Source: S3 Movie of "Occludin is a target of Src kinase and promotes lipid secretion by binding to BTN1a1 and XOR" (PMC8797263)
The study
The authors ask what OCLN, known as a tight junction protein, does in the handling of lipid droplets by mouse mammary epithelial cells, using mutant mice, electron microscopy, protein binding tests and live imaging of tagged proteins.

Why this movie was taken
It is part of a colocalization assay in living cells. OCLN is tagged with one fluorescent protein and XOR, a protein earlier linked to milk lipid secretion, with another. The movie caption and methods give mCherry-OCLN (red), so XOR should be EGFP (green); one figure legend gives the opposite tags, so the colour assignment is not fully certain. Yellow is red and green signal overlapping in the image. The text says primary mammary cells, the methods say HC11 mouse mammary cells kept 4 days in differentiation medium. Confocal microscopy (Zeiss LSM980), single merged panel, 62 frames, no clock printed, frame interval not stated. Scale bar 2 µm.

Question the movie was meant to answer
Where are the OCLN and XOR signals relative to each other in living cells, and how do they behave over time?

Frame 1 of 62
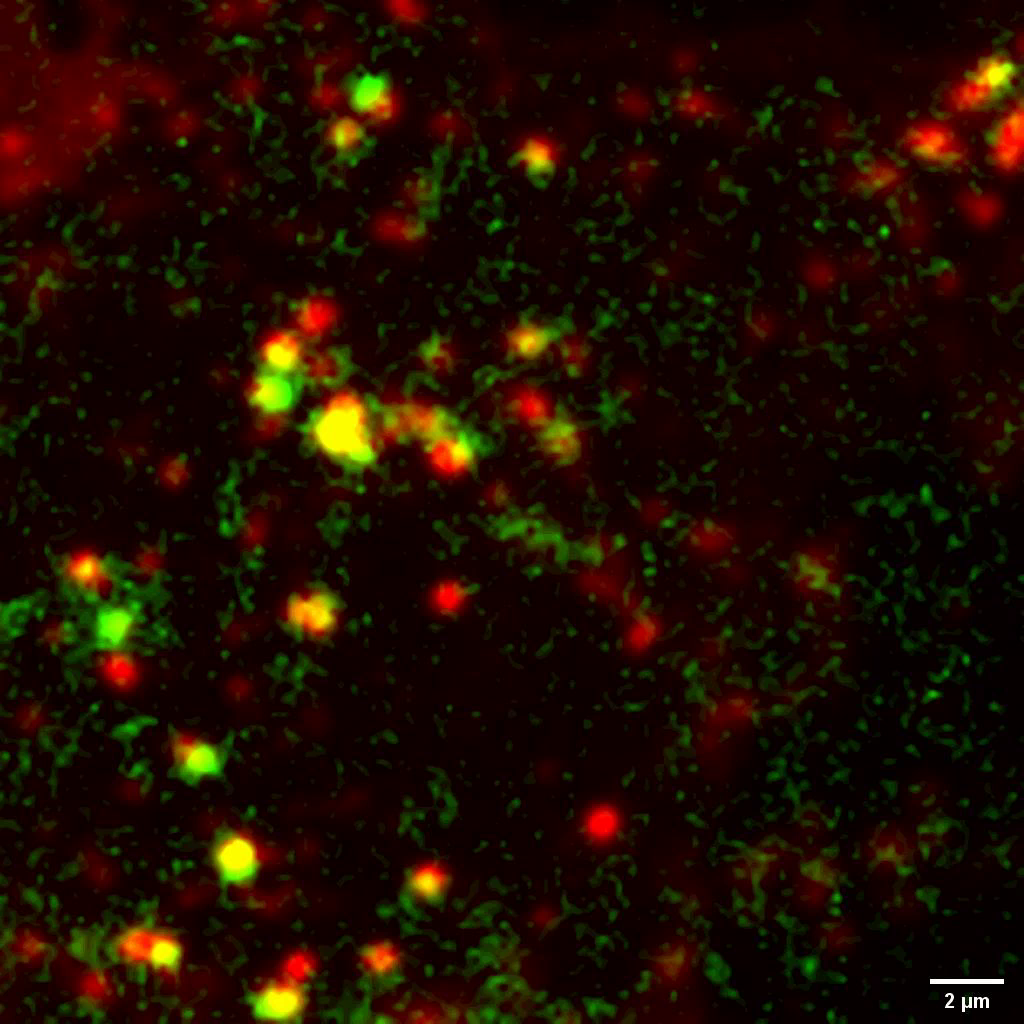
Mammary epithelial cells make milk fat as lipid droplets, which form at the ER and leave through the apical membrane, each wrapped in plasma membrane. XOR is a largely cytosolic enzyme that, in earlier work, gathers at this membrane with butyrophilin and droplet-coat proteins to help envelop the fat. OCLN spans the membrane four times, so away from junctions it should sit on vesicles or other membranes. The experiment asks whether the two proteins share structures in living cells and stay together as these move.

At the start, OCLN is concentrated in scattered puncta, mostly about 1 µm or less across, with no continuous junctional line in this field. XOR forms fewer bright bodies over a fine, weak background, probably cytosolic protein plus noise. Many bright puncta carry both proteins, including the largest cluster, while others carry OCLN alone and a few are mainly XOR. Several pairs sit side by side rather than fully merged, which suggests neighbouring domains or touching vesicles. The offset varies in direction, so uniform channel misalignment cannot explain it all, though movement between channel exposures could.

Overlap at this resolution does not prove binding, and without a lipid marker these bodies cannot be called droplets. Protein names follow the caption's tag assignment.

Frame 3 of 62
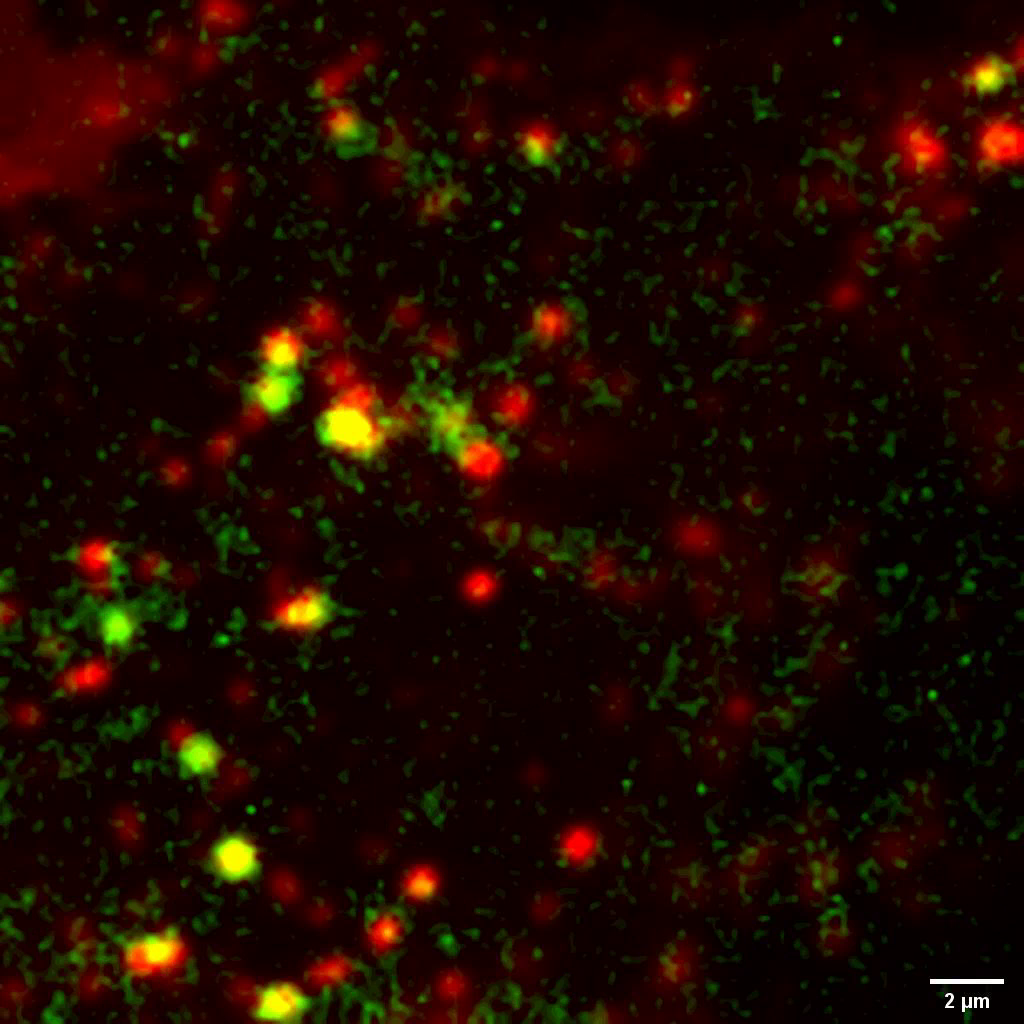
OCLN appears to travel on small carriers that move separately from the steadier bodies holding both proteins. Two isolated OCLN-only puncta each advance just under 1 µm, in different directions, ruling out field drift; each keeps its heading over both steps, suggesting motor transport, though two steps cannot exclude diffusion. Meanwhile most of the brightest double-labelled bodies hardly move, probably because they are larger, tethered or crowded, and the largest cluster only rearranges internally.

One OCLN punctum beside an XOR-rich body slides away by nearly 1 µm while that body stays put, so this side-by-side pair was two separate structures, not neighbouring domains of one.

The overlap is also changeable: one small OCLN punctum near the lower cluster progressively loses XOR signal, and a bright XOR body disappears after the first frame. XOR could be dispersing into the cytosol, but movement out of the thin focal plane could explain either.

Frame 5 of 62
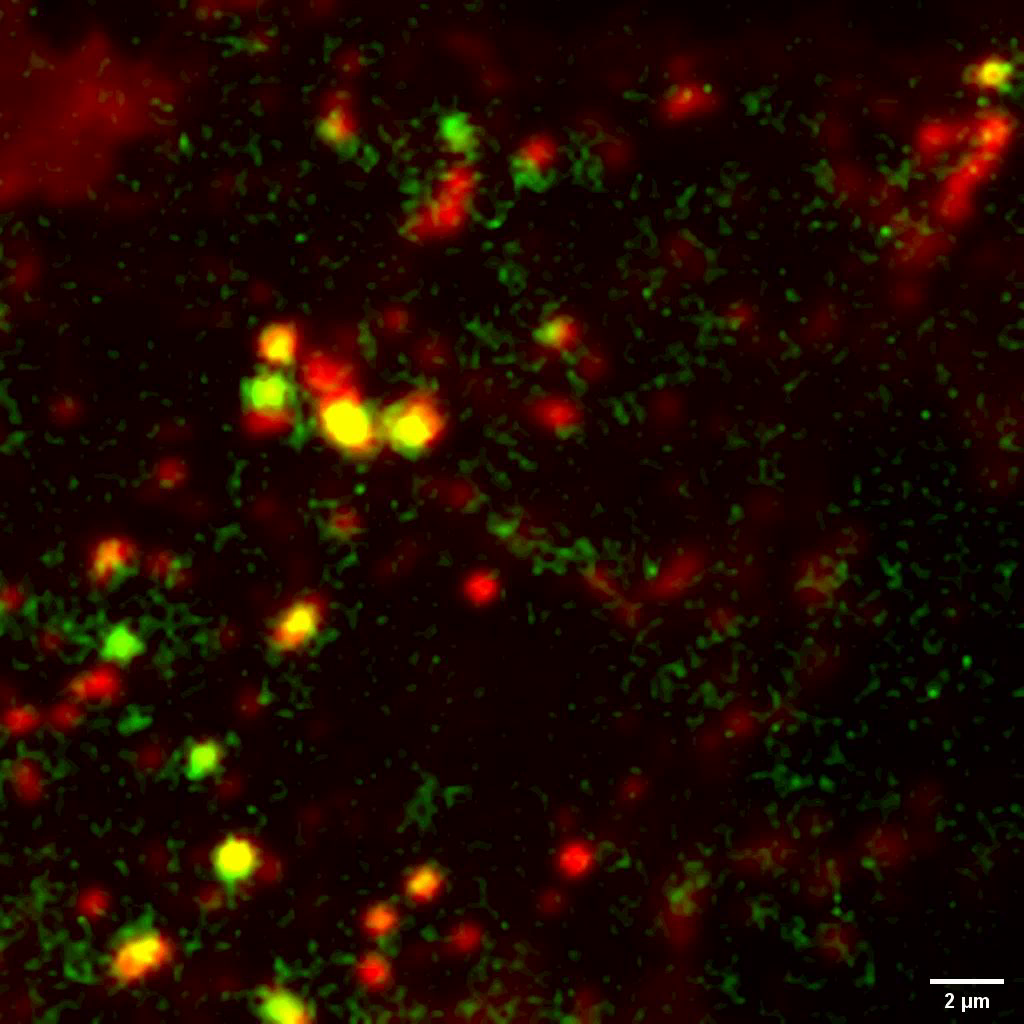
A carrier holding both OCLN and XOR probably joins the largest cluster here. At first OCLN still marks the site where a double-labelled body sat one step earlier, while diffuse XOR lies about 1.2 µm away on the cluster side, around a fainter double-labelled spot. One step later OCLN has left the old site and a brighter, compact body carrying both proteins sits at the near edge of the cluster; it then moves about 0.5 µm to touch it. One body that moved between the OCLN and XOR exposures would give this sequence, although XOR recruitment or a second body rising into focus could contribute. The two cores remain distinct, so this shows contact, not fusion.

OCLN membranes also change shape without matching XOR. Near the upper right edge, OCLN puncta give way to a chain or tubule over 2 µm long, while the double-labelled body beside it stays nearly still. This could be a tubular endosome or carriers queued along a microtubule; motion during scanning might exaggerate its length.

An isolated OCLN-only punctum below the main cluster holds its position over both steps, so lacking XOR does not by itself mean being mobile.

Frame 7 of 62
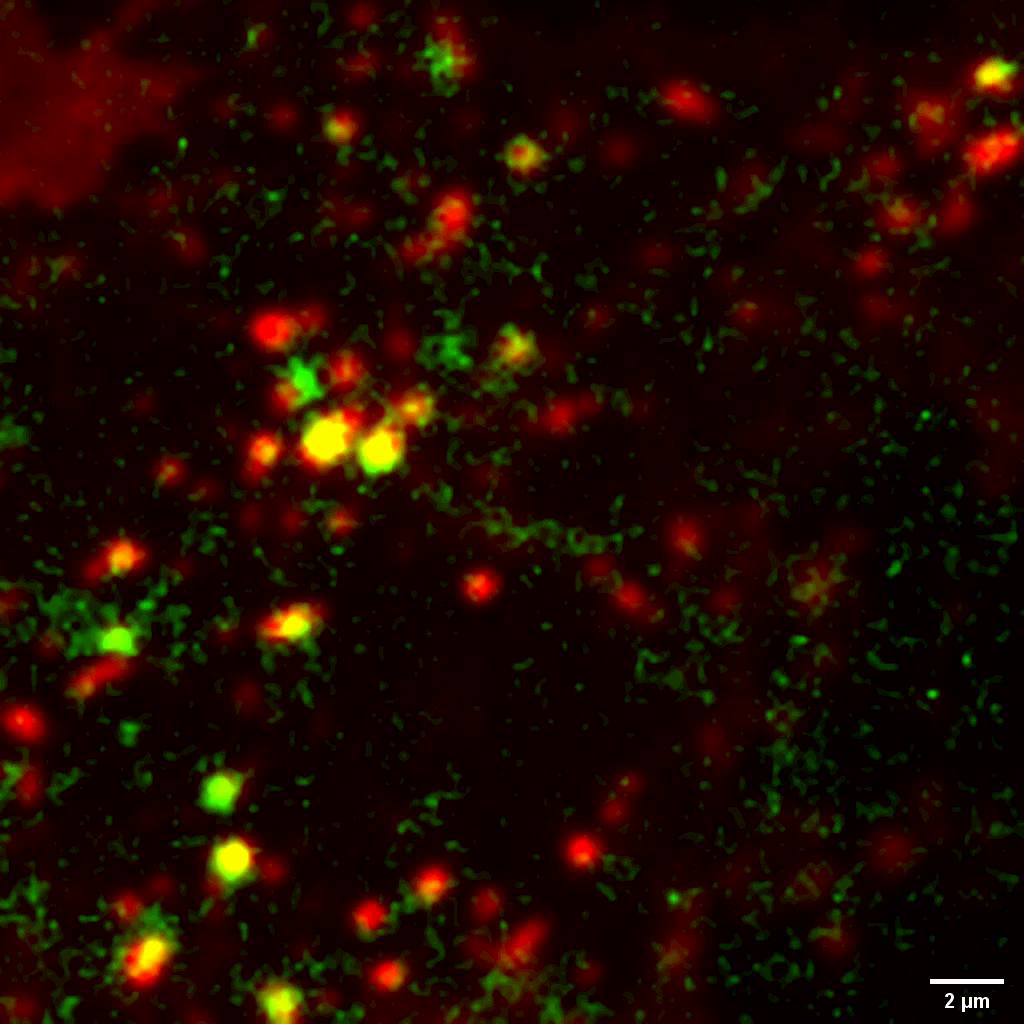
Bodies carrying both OCLN and XOR can travel without separating their signals. The two brightest in the main cluster shift about 0.8 and 1.1 µm in the same direction, staying side by side, while the isolated OCLN punctum below stays put, so field drift is excluded. My earlier suggestion that such bodies are tethered holds only intermittently; they are probably linked, or pulled by shared cytoskeletal flow or motors. The second leaves a small double-labelled body behind, possibly a neighbour hidden at its flank.

Association elsewhere changes both ways. At the cluster's upper edge, XOR first lies to one side of OCLN, then leaves it nearly alone. Above the cluster, a side-by-side pair comes to overlap, ending with XOR around an OCLN-richer centre. XOR may be rearranging on a vesicle, but two objects crossing or tilting would look similar.

The OCLN chain breaks into separate puncta and one short rod, fitting queued carriers dispersing or a tubule dividing.

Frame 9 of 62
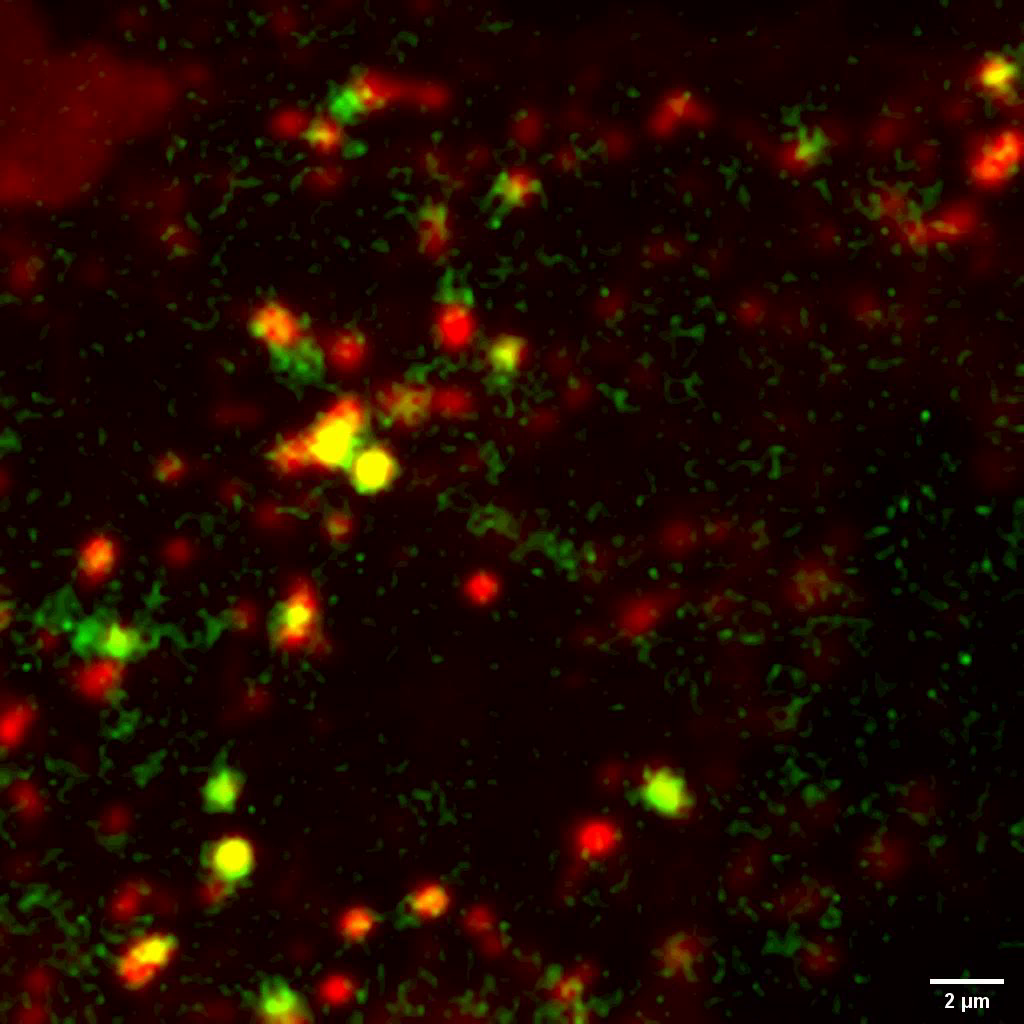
Some OCLN–XOR associations last while others are brief. In the main cluster, the two brightest double-labelled bodies stay in contact as one swings about 0.6 µm around the other, and a smaller OCLN-rich body closes in on them. Their cores remain separate, so this fits tethering or crowding, without evidence of fusion.

Just above, XOR and OCLN overlap in one frame, then lie about 1 µm apart in the next, while a neighbouring double-labelled body barely moves. Two carriers probably crossed, although fast motion between channel exposures could add to the offset. The XOR surround I described earlier also becomes lopsided, which weakens the idea of a stable XOR coat.

Near the upper edge, an XOR-rich body with OCLN alongside appears to travel nearly 3 µm over two steps, suggesting motor transport if it is the same body. Far from the cluster, a large XOR-rich body carrying some OCLN appears within one frame; arrival from another focal plane is likelier than assembly there.

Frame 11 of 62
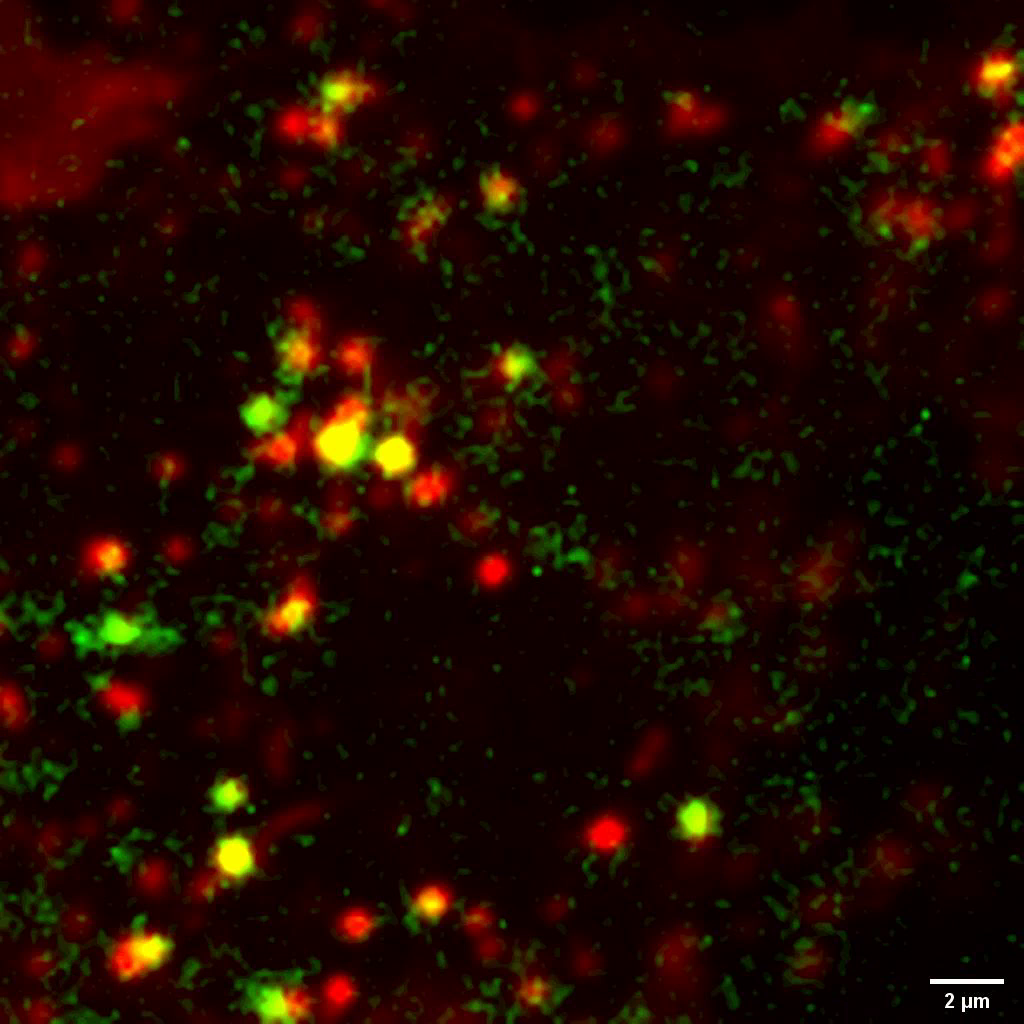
The two brightest double-labelled bodies in the main cluster begin to come apart. They are still touching in the middle of the interval, then the smaller one moves about 0.6 µm and a narrow gap opens, clear in OCLN but only slight in XOR. Each keeps both OCLN and XOR, so their contact looks reversible, without fusion or visible loss of either protein, and any tether was loose or temporary.

XOR also collects without matching OCLN. A diffuse XOR patch beside the cluster's upper-left body becomes a compact, XOR-rich body as it shifts about 1.7 µm over two steps. XOR may be condensing on a membrane, but a vesicle moving into focus would look the same.

Farther left, an OCLN body moves away from an XOR-rich patch, showing they were separate neighbours. The large XOR-rich body far from the cluster jumps about 1 µm, then pauses, keeping some OCLN throughout. Such stop-and-go movement fits intermittent motor transport, although two steps cannot establish it.

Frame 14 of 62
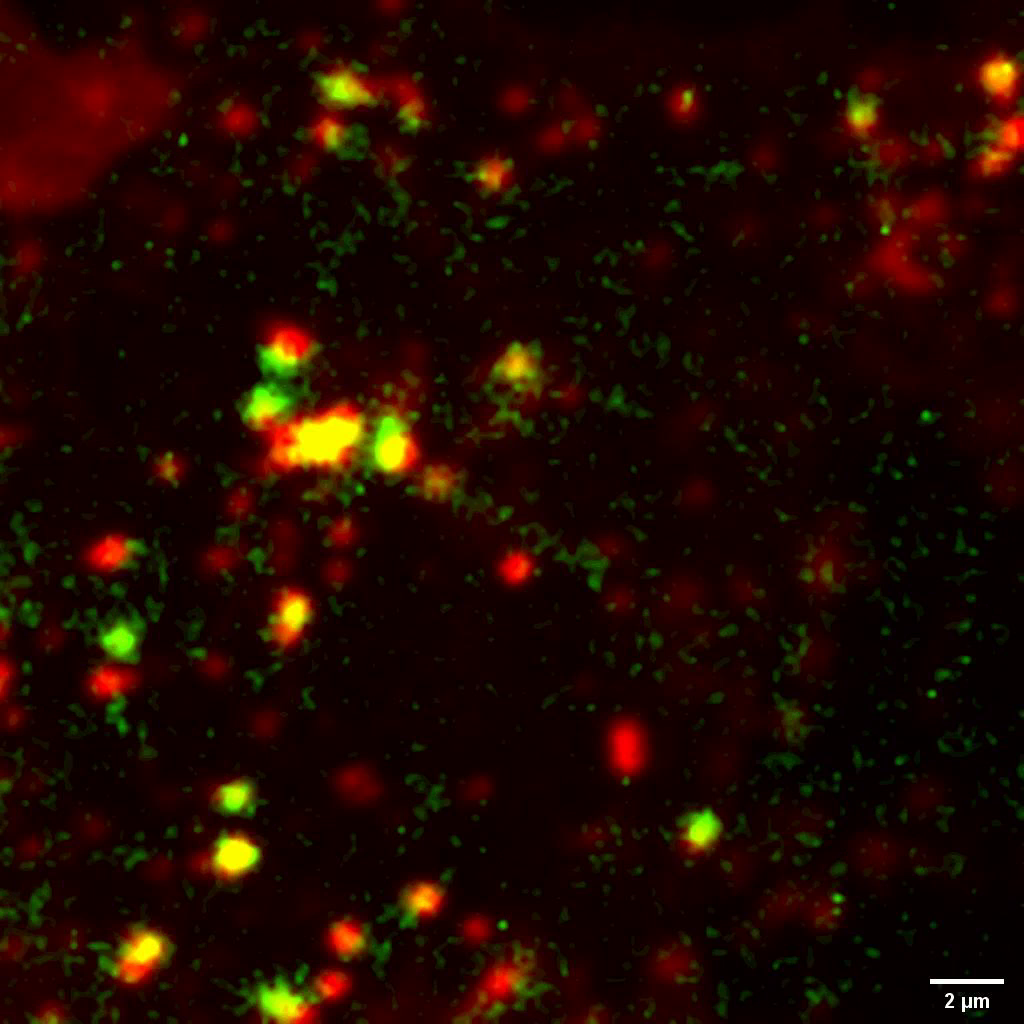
OCLN carriers alternate between rest and rapid travel, while XOR-rich bodies can stay behind. Far below the cluster, an OCLN-only punctum closes to about 2 µm from a nearly stationary XOR-rich body, holds that distance for a step, then runs about 2 µm in one step on a heading that widens the gap to about 3 µm, without picking up visible XOR. Its stretched outline along the run could be deformation or motion during scanning. The isolated OCLN punctum that had held still also shifts about 0.7 µm in the last step, in another direction. This pattern fits intermittent motor transport, so stillness marks a pause rather than a permanent tether.

In the main cluster, the largest double-labelled body becomes two-lobed, compacts, then lengthens to roughly 2 µm. This reversal favours crowded bodies shifting past each other over fusion. Its smaller partner, which had overlapped almost fully, ends with XOR offset from OCLN; a second body beside it or fast movement between exposures could explain this.

Farther left, the spread-out XOR patch becomes compact, through clustering or refocusing.

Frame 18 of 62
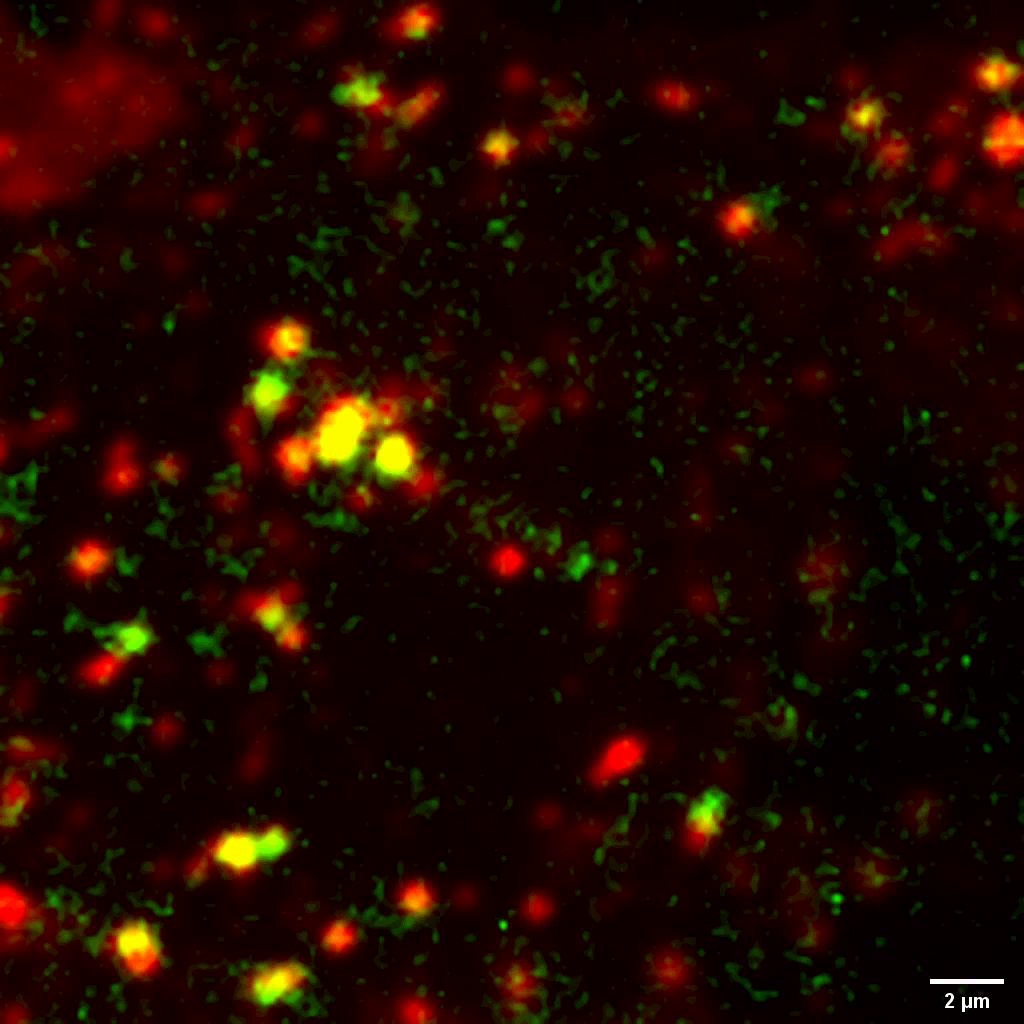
A carrier of OCLN and XOR makes the longest run so far, and its behaviour suggests some apparent separations are timing effects. Beside the main cluster, a double-labelled body with overlapping signals travels about 7 µm away over four steps on a nearly straight course, probably motor-driven. While it runs, XOR stays roughly 1 µm ahead of OCLN, then partly overlaps it again as it slows. Two linked carriers could do this, but one body imaged in OCLN before XOR fits better. Several brief separations I described as carriers crossing or XOR rearranging may therefore have the same cause.

Near the lower left, an XOR-rich body shows a similar offset while moving, then settles against a bright double-labelled body without visible fusion. In the main cluster, the smaller bright body regains overlap.

The fast OCLN-only carrier moves about 1.4 µm, then retraces its path, still without XOR. This reversal fits opposing motors, and XOR is evidently not needed for OCLN transport.

